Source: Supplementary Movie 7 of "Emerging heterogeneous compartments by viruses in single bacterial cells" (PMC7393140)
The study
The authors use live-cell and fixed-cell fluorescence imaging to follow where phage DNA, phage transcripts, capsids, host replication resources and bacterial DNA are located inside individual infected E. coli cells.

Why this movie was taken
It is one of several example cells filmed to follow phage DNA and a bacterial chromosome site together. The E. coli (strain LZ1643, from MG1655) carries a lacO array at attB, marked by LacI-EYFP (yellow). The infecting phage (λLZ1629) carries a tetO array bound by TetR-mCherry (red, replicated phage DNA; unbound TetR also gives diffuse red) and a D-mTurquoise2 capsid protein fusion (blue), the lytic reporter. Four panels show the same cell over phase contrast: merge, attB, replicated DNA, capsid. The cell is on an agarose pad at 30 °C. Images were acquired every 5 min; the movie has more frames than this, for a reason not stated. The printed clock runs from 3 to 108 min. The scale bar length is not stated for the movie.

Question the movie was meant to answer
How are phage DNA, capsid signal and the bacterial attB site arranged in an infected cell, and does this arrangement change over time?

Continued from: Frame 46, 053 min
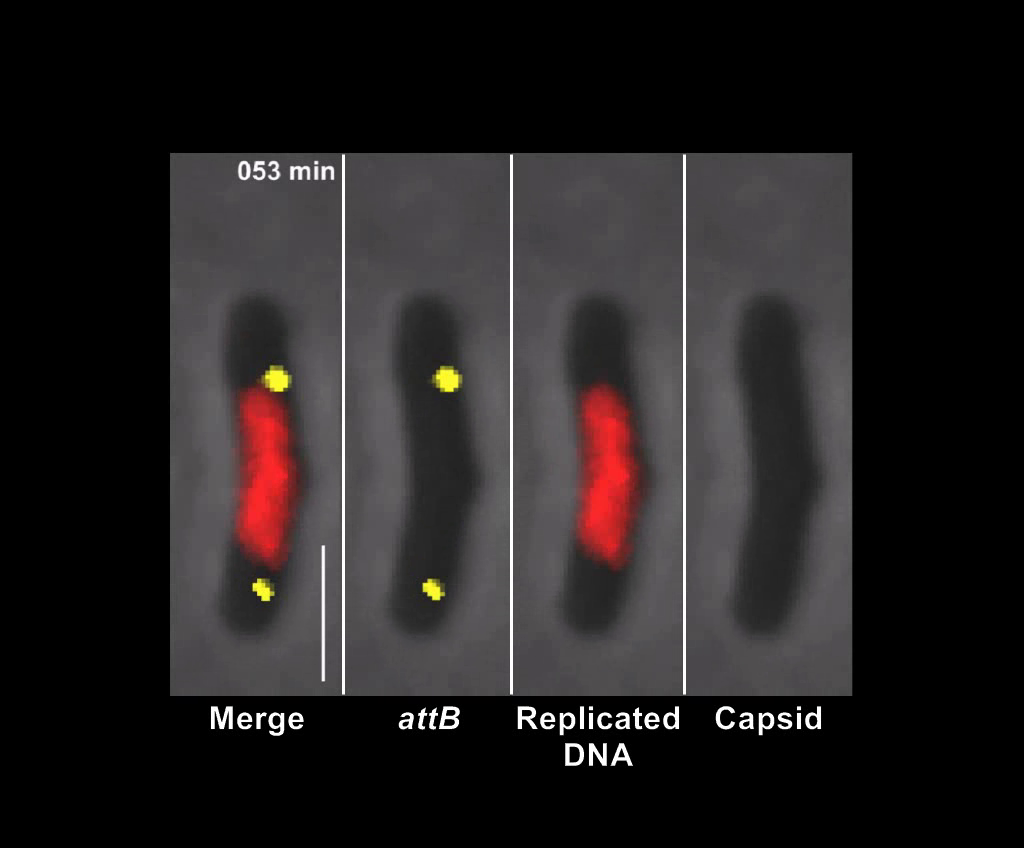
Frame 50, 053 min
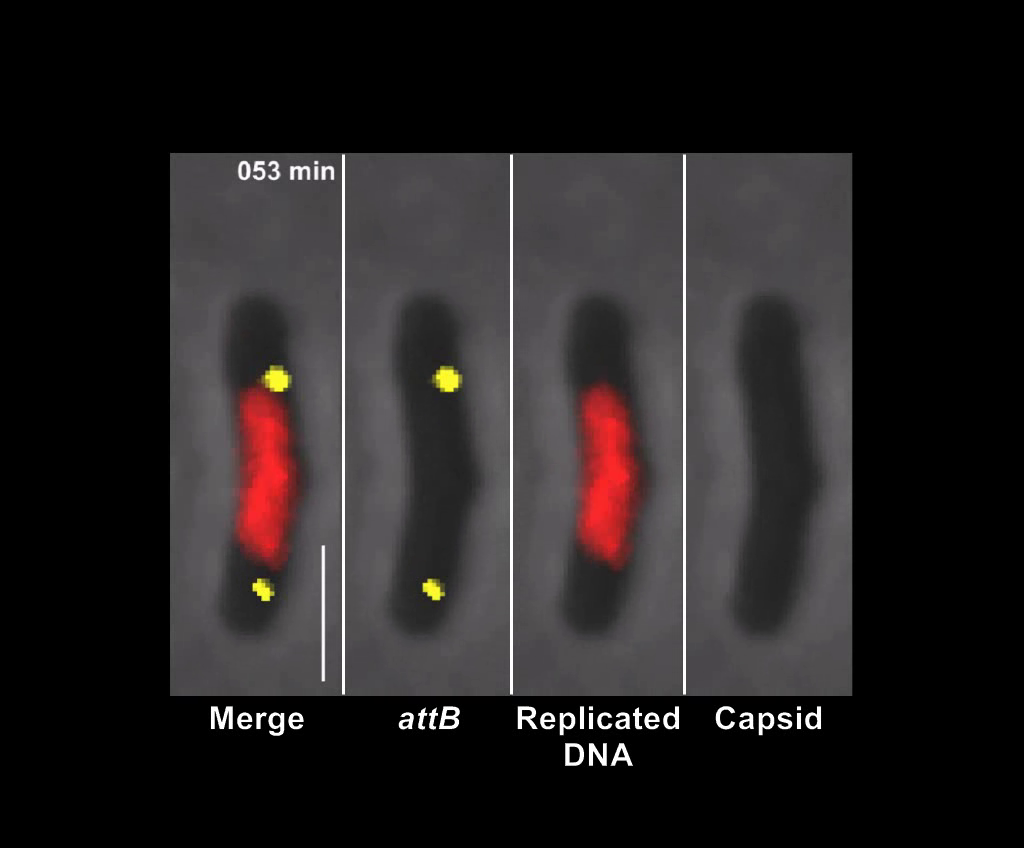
The infected cell shows no biological change here: the clock stays at 53 min, and the TetR-mCherry pool, both attB foci and the empty D-mTurquoise2 channel are the same. This is almost certainly one acquisition held on screen, so it does not show that replication or attB movement paused.

The held state does show a clear spatial order, with phage DNA occupying the middle of the cell across most of its width and one host attB site beyond each end. One site lies so close to the pool's corner that optical blur could hide contact, while the other is separated by a visible gap. LacI-EYFP marks only one locus per chromosome copy, so host DNA elsewhere could still mingle with the phage pool. Such a large, lasting pool favours lysis: in the study's example lysogenic cell, a different reporter strain, the replicated-DNA signal stayed diffuse. One comparison cell does not settle it, and no capsid protein is detectable yet.

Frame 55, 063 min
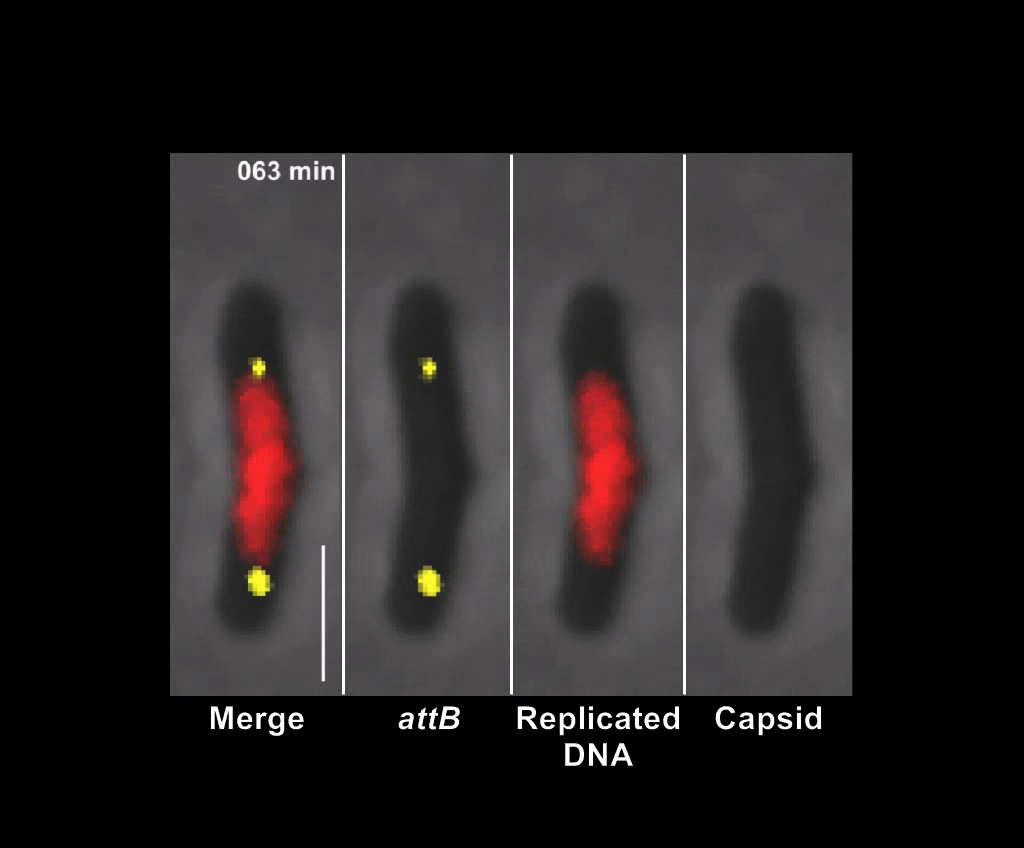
The phage DNA pool has nearly stopped lengthening and is rearranging inside its territory. From 53 to 63 min it grows about as little as the cell does, keeping just over half the cell's length. The densest TetR-mCherry signal gathers at midcell and spreads into the bend in the cell's outer side, while the ends become fainter. DNA redistribution could do this; because TetR is limited, slower expansion does not prove slower replication.

The attB site that had been clear of the pool moves inward to its edge by 58 min, then partly back poleward. The opposite site shifts from the cell's side toward its midline, just beyond the pool. The loci therefore fluctuate at the pool's borders instead of separating steadily, which suits confinement by phage DNA better than continuing segregation. One focus shrinks sharply at 63 min, perhaps by leaving focus; this is not evidence of integration. D-mTurquoise2 remains undetectable, so fate is unresolved.

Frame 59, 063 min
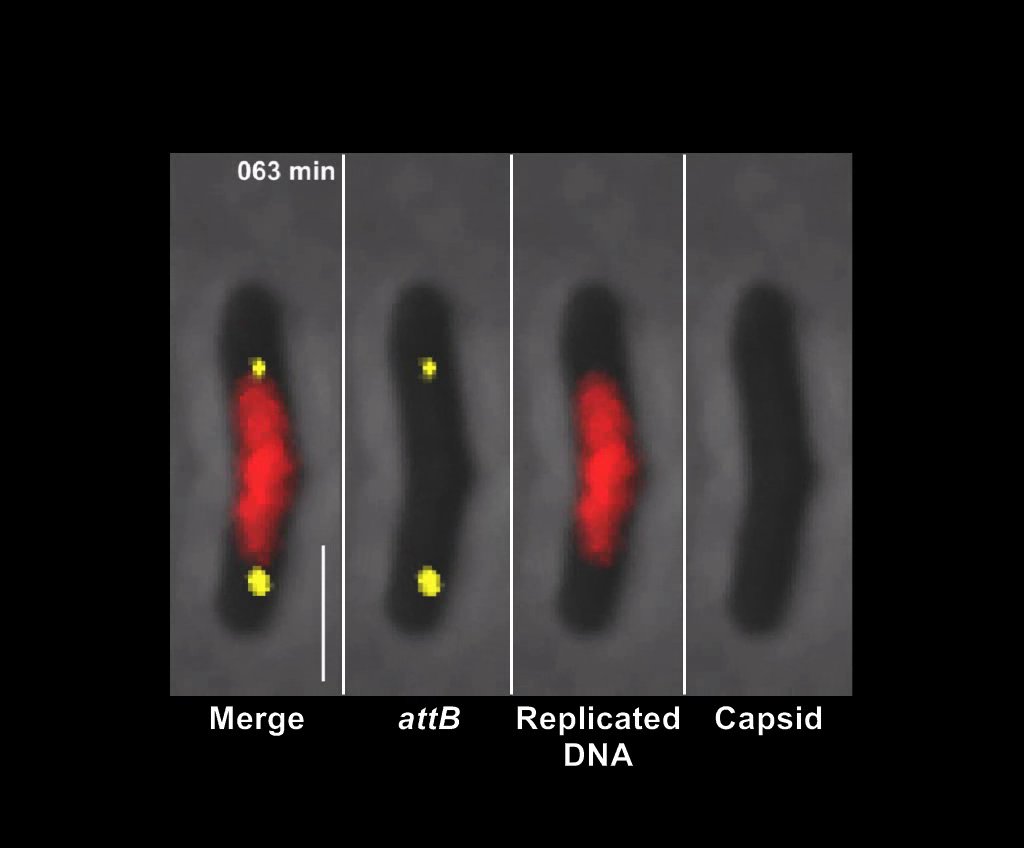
The infected cell shows no biological change here: the clock stays at 63 min, and the TetR-mCherry pool, both attB foci and the empty D-mTurquoise2 channel are the same. This is almost certainly one acquisition held on screen, so it does not show that phage replication stopped or that the attB loci became fixed.

The held state does show that phage DNA reaches the cell's bulging outer side at midcell, where its signal is densest. The bulge may simply give the DNA more room, or misdirected wall growth at a stalled division site could have shaped it; without wall or FtsZ markers, both are guesses. The cell still has no constriction. Capsid protein remains undetectable about 50 min after the phage DNA cluster became compact, but this does not argue against lysis. In the two other lytic cells filmed with these reporters, clusters were visible by about 10 min and capsid signal appeared only at about 60 to 65 min, so the present absence is still within ordinary lytic timing.

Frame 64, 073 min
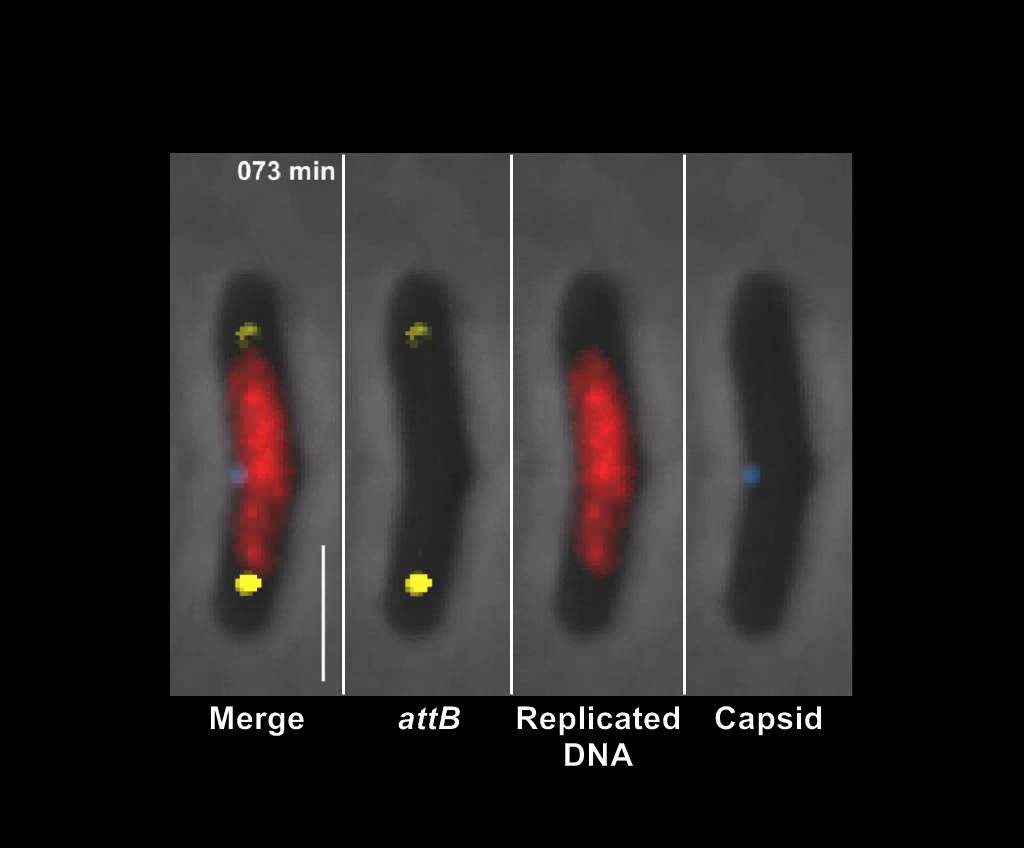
The infection now shows its first sign of a lytic outcome: D-mTurquoise2, absent at 68 min, appears by 73 min as one compact focus at midcell, on the inner side of the bend. Q-dependent late genes have therefore probably been active for some time, given fluorophore maturation. D binds lambda heads as they expand during DNA packaging, so a focus, instead of diffuse protein, suggests assembled heads; a protein aggregate is possible. It lies at the phage pool's edge where TetR-mCherry is weak, placing capsid protein beside the DNA to be packaged, though packaging itself is not visible.

The pool's near-stop by 63 min was temporary: it lengthens about 17% while the cell grows roughly 4%, and its signal becomes denser in one half. The attB site beyond that half moves poleward nearly three times as far as the pool's edge advances, so the gap between them about doubles. Contact with the edge therefore cannot have carried it all the way; displacement of the wider nucleoid is likelier. That focus dims by 73 min, probably by leaving focus, since it brightened at 68 min.

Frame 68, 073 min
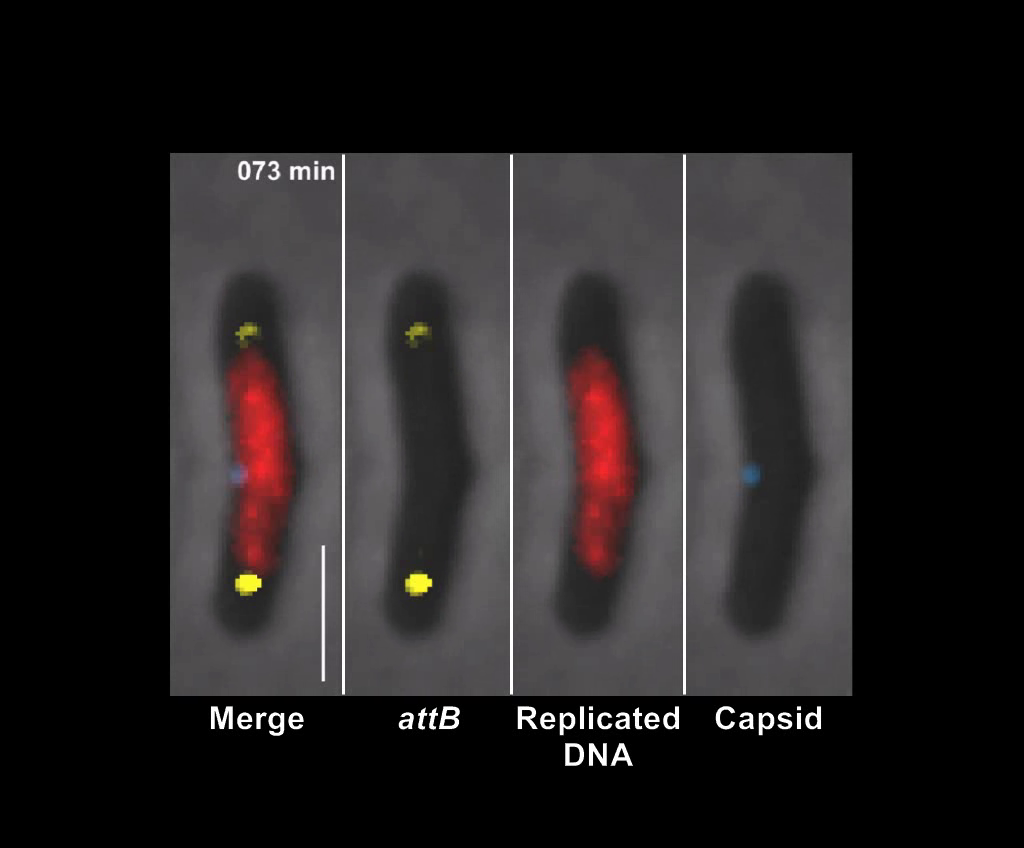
The infected cell shows no biological change here: the clock stays at 73 min, and the D-mTurquoise2 focus, TetR-mCherry pool and both attB foci are the same. This is almost certainly one acquisition held on screen, so it does not show that capsid production or phage replication stalled.

The held state does call for caution about the lytic reading. The single capsid focus lies right at the cell's inner side, with no detectable D-mTurquoise2 elsewhere. One lambda head carries about 400 D proteins, so a small spot could be one or a few new heads. If the infecting particles also carried the fusion, it could instead be a phage on the cell surface coming into focus. New or brightening capsid signal inside the cell would support late gene expression. The focus is far from both attB sites, which remain beyond opposite ends of the phage DNA.

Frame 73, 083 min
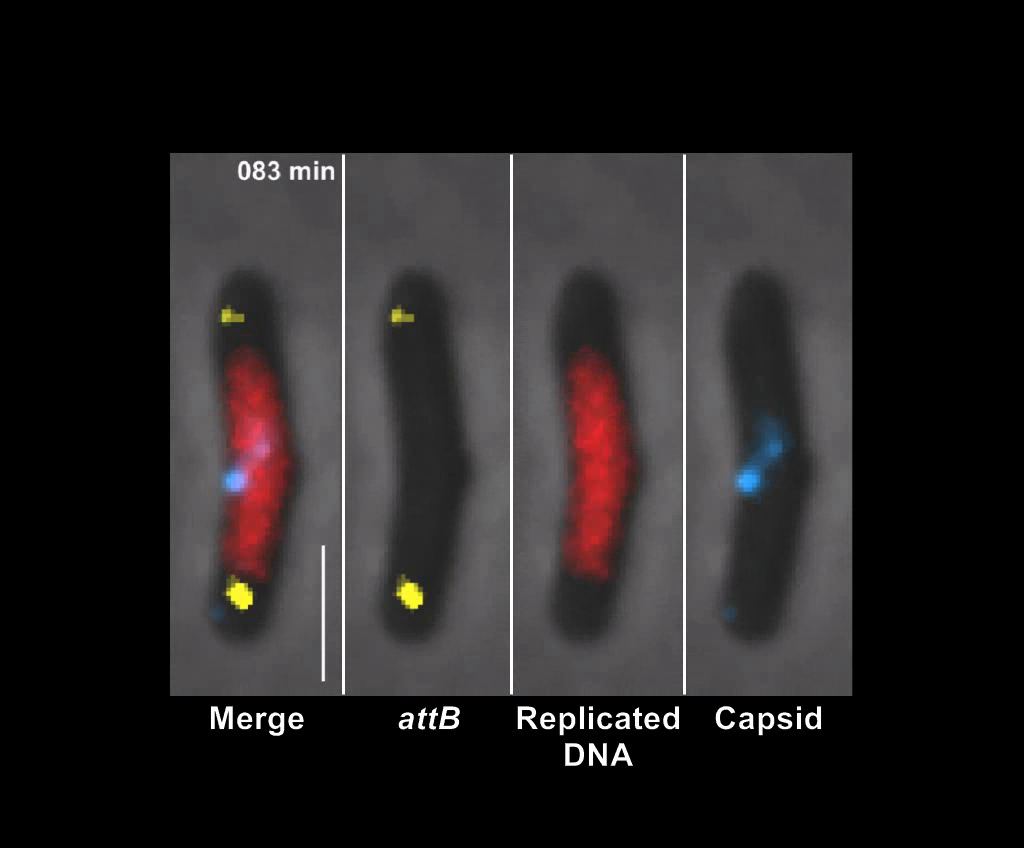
The infection is now in a lytic program: capsid protein accumulates within the territory of phage DNA. The D-mTurquoise2 focus brightens at 78 min, when fainter patches appear across midcell, and by 83 min it is much brighter and continues into a band reaching toward the outer bend. New internal signal argues against a phage lying on the surface, the alternative raised for the first focus. The band overlaps the TetR-mCherry pool, so new heads probably assemble among the genomes they will package, though packaging itself is not visible and projection could exaggerate overlap. A separate faint spot at the cell edge near one pole may be an adsorbed particle.

The DNA pool lengthens only about as much as the cell, roughly 2%, and its signal becomes more even. The attB sites separate by about 10%, leaving wider gaps beyond the pool, so its advancing edge did not simply push them; locus motion or wider nucleoid displacement could. Neither site lies near the capsid band, although the faint pole spot is within half a cell width of one of them.

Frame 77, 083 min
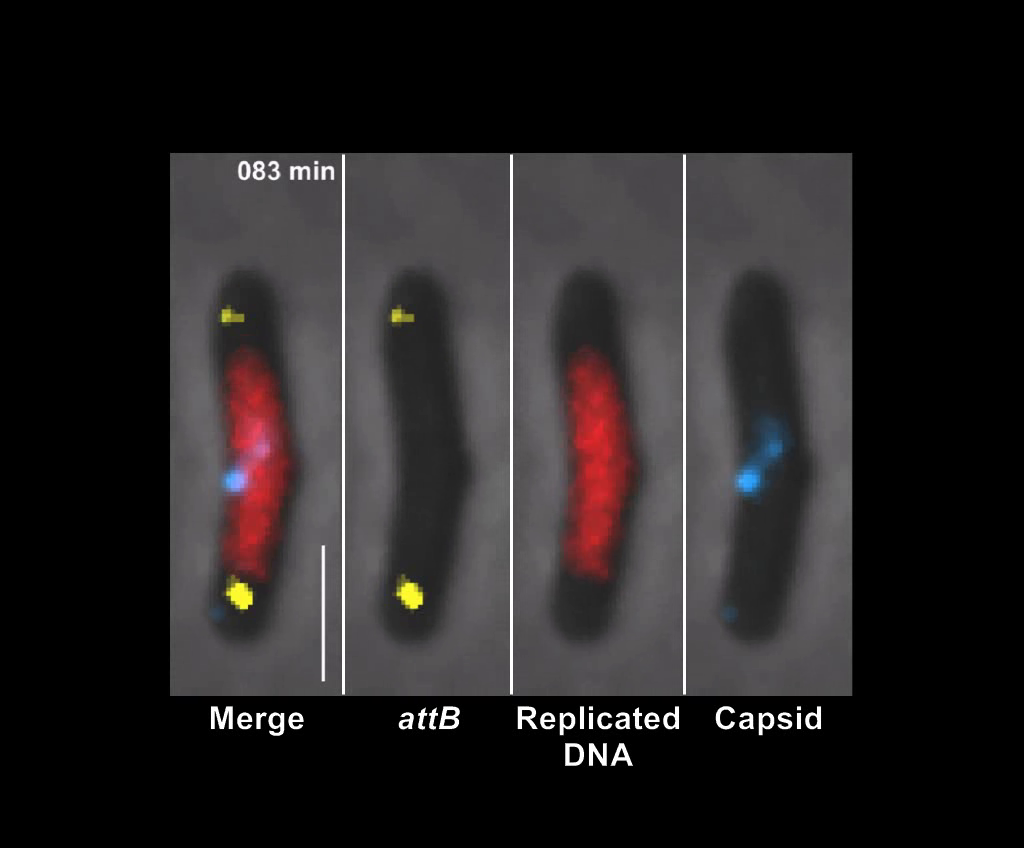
The infected cell shows no biological change here: the clock stays at 83 min, and the capsid band, TetR-mCherry pool and both attB foci are the same. This is almost certainly one acquisition held on screen, so it does not show that head production or phage replication paused.

The held state does show that capsid protein is more confined than phage DNA. The DNA pool fills about 60% of the cell's length, whereas the D-mTurquoise2 band covers only about a third of the pool, with its brightest focus at the pool's inner edge. Head assembly may therefore have begun at a few sites, perhaps near where late transcripts are made, though transcripts are not labelled here. Packaging should strip TetR from DNA, yet TetR-mCherry shows no clear gap along the band. A few filled heads would be too small a loss to see, so packaging remains unresolved. The cell is intact, with no sign of lysis.

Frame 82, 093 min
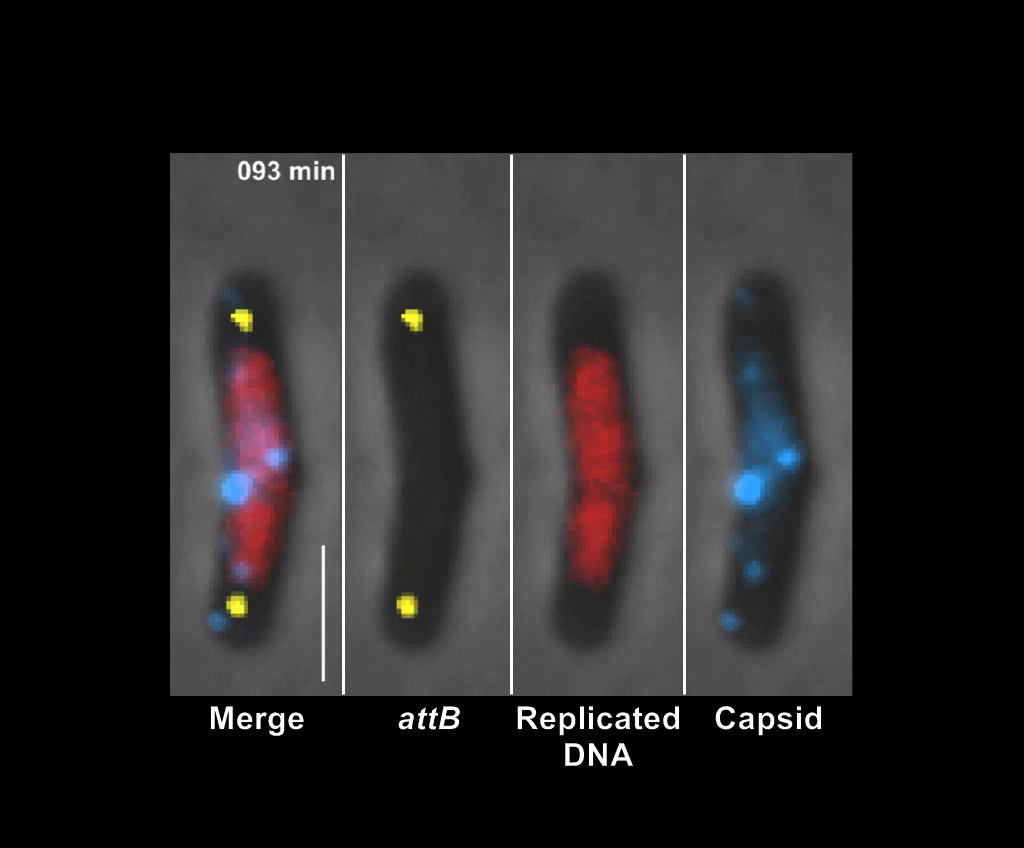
Capsid production is ramping up and spreading through the phage DNA territory. The brightest D-mTurquoise2 focus, at the inner side of midcell, enlarges, while a second sharpens and brightens toward the outer bend. By 88 min diffuse signal fills much of one half of the pool and small foci appear near its ends, strengthening by 93 min. The diffuse part could be unassembled D or many scattered heads. The spot at the cell edge near one pole also brightens and a faint one appears near the other pole, so my adsorbed-particle reading is less secure; heads leaving the pool are possible.

TetR-mCherry now weakens across midcell beside the largest capsid focus, leaving two denser masses. Packaging that strips TetR, or capsids excluding DNA, could do this, as could DNA rearrangement.

The attB sites hold their separation beyond the pool, away from the main capsid foci. The dim site brightens again at 88 min, so its fading was probably focus, not locus loss. The cell remains intact.

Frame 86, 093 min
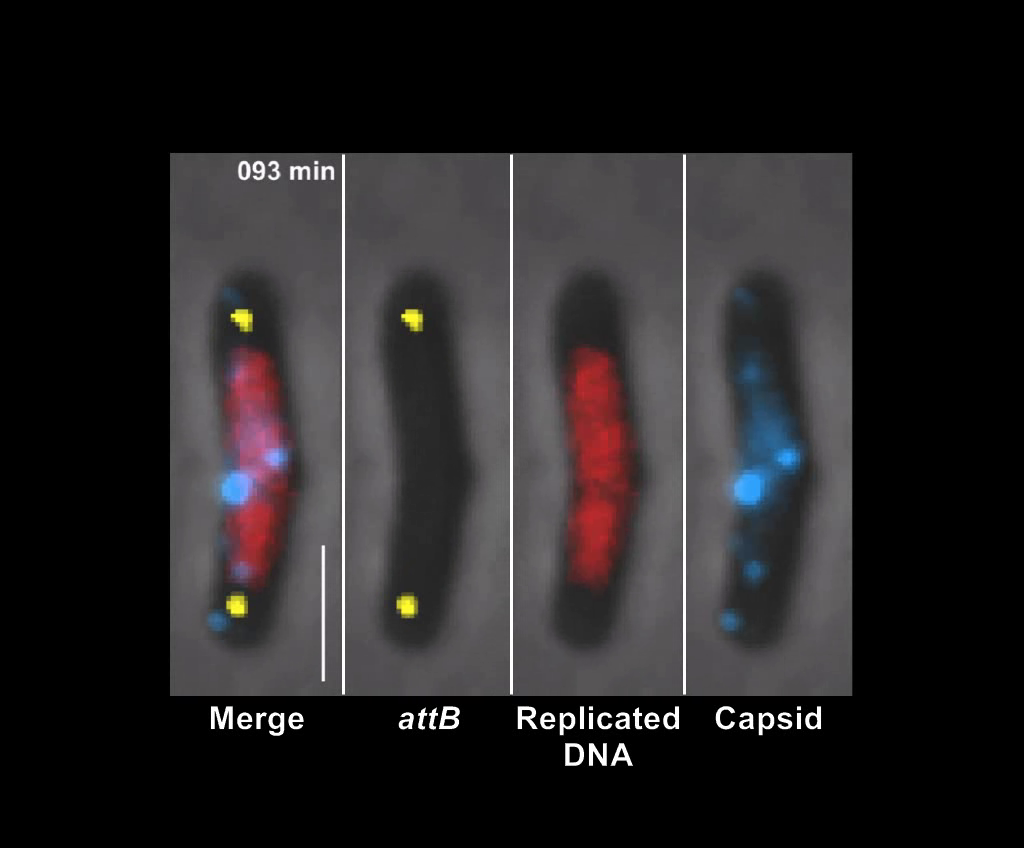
The infected cell shows no biological change here: the clock stays at 93 min, and the capsid foci, TetR-mCherry pool and both attB sites are the same. This is almost certainly one acquisition held on screen, so it does not show that head production or DNA packaging paused.

The held state does help with the weak TetR-mCherry zone at midcell. It lies level with the largest capsid focus, but the diffuse D-mTurquoise2 in one half of the pool overlaps phage DNA that is still strongly labelled. Capsid protein in general therefore does not visibly exclude phage DNA or strip its TetR. A local effect of densely packed heads or packaging remains possible, as does chance DNA rearrangement. The two brightest foci sit toward opposite sides of the cell, perhaps because large assemblies are pushed to the margin of the DNA. The cell remains intact, without visible lysis.

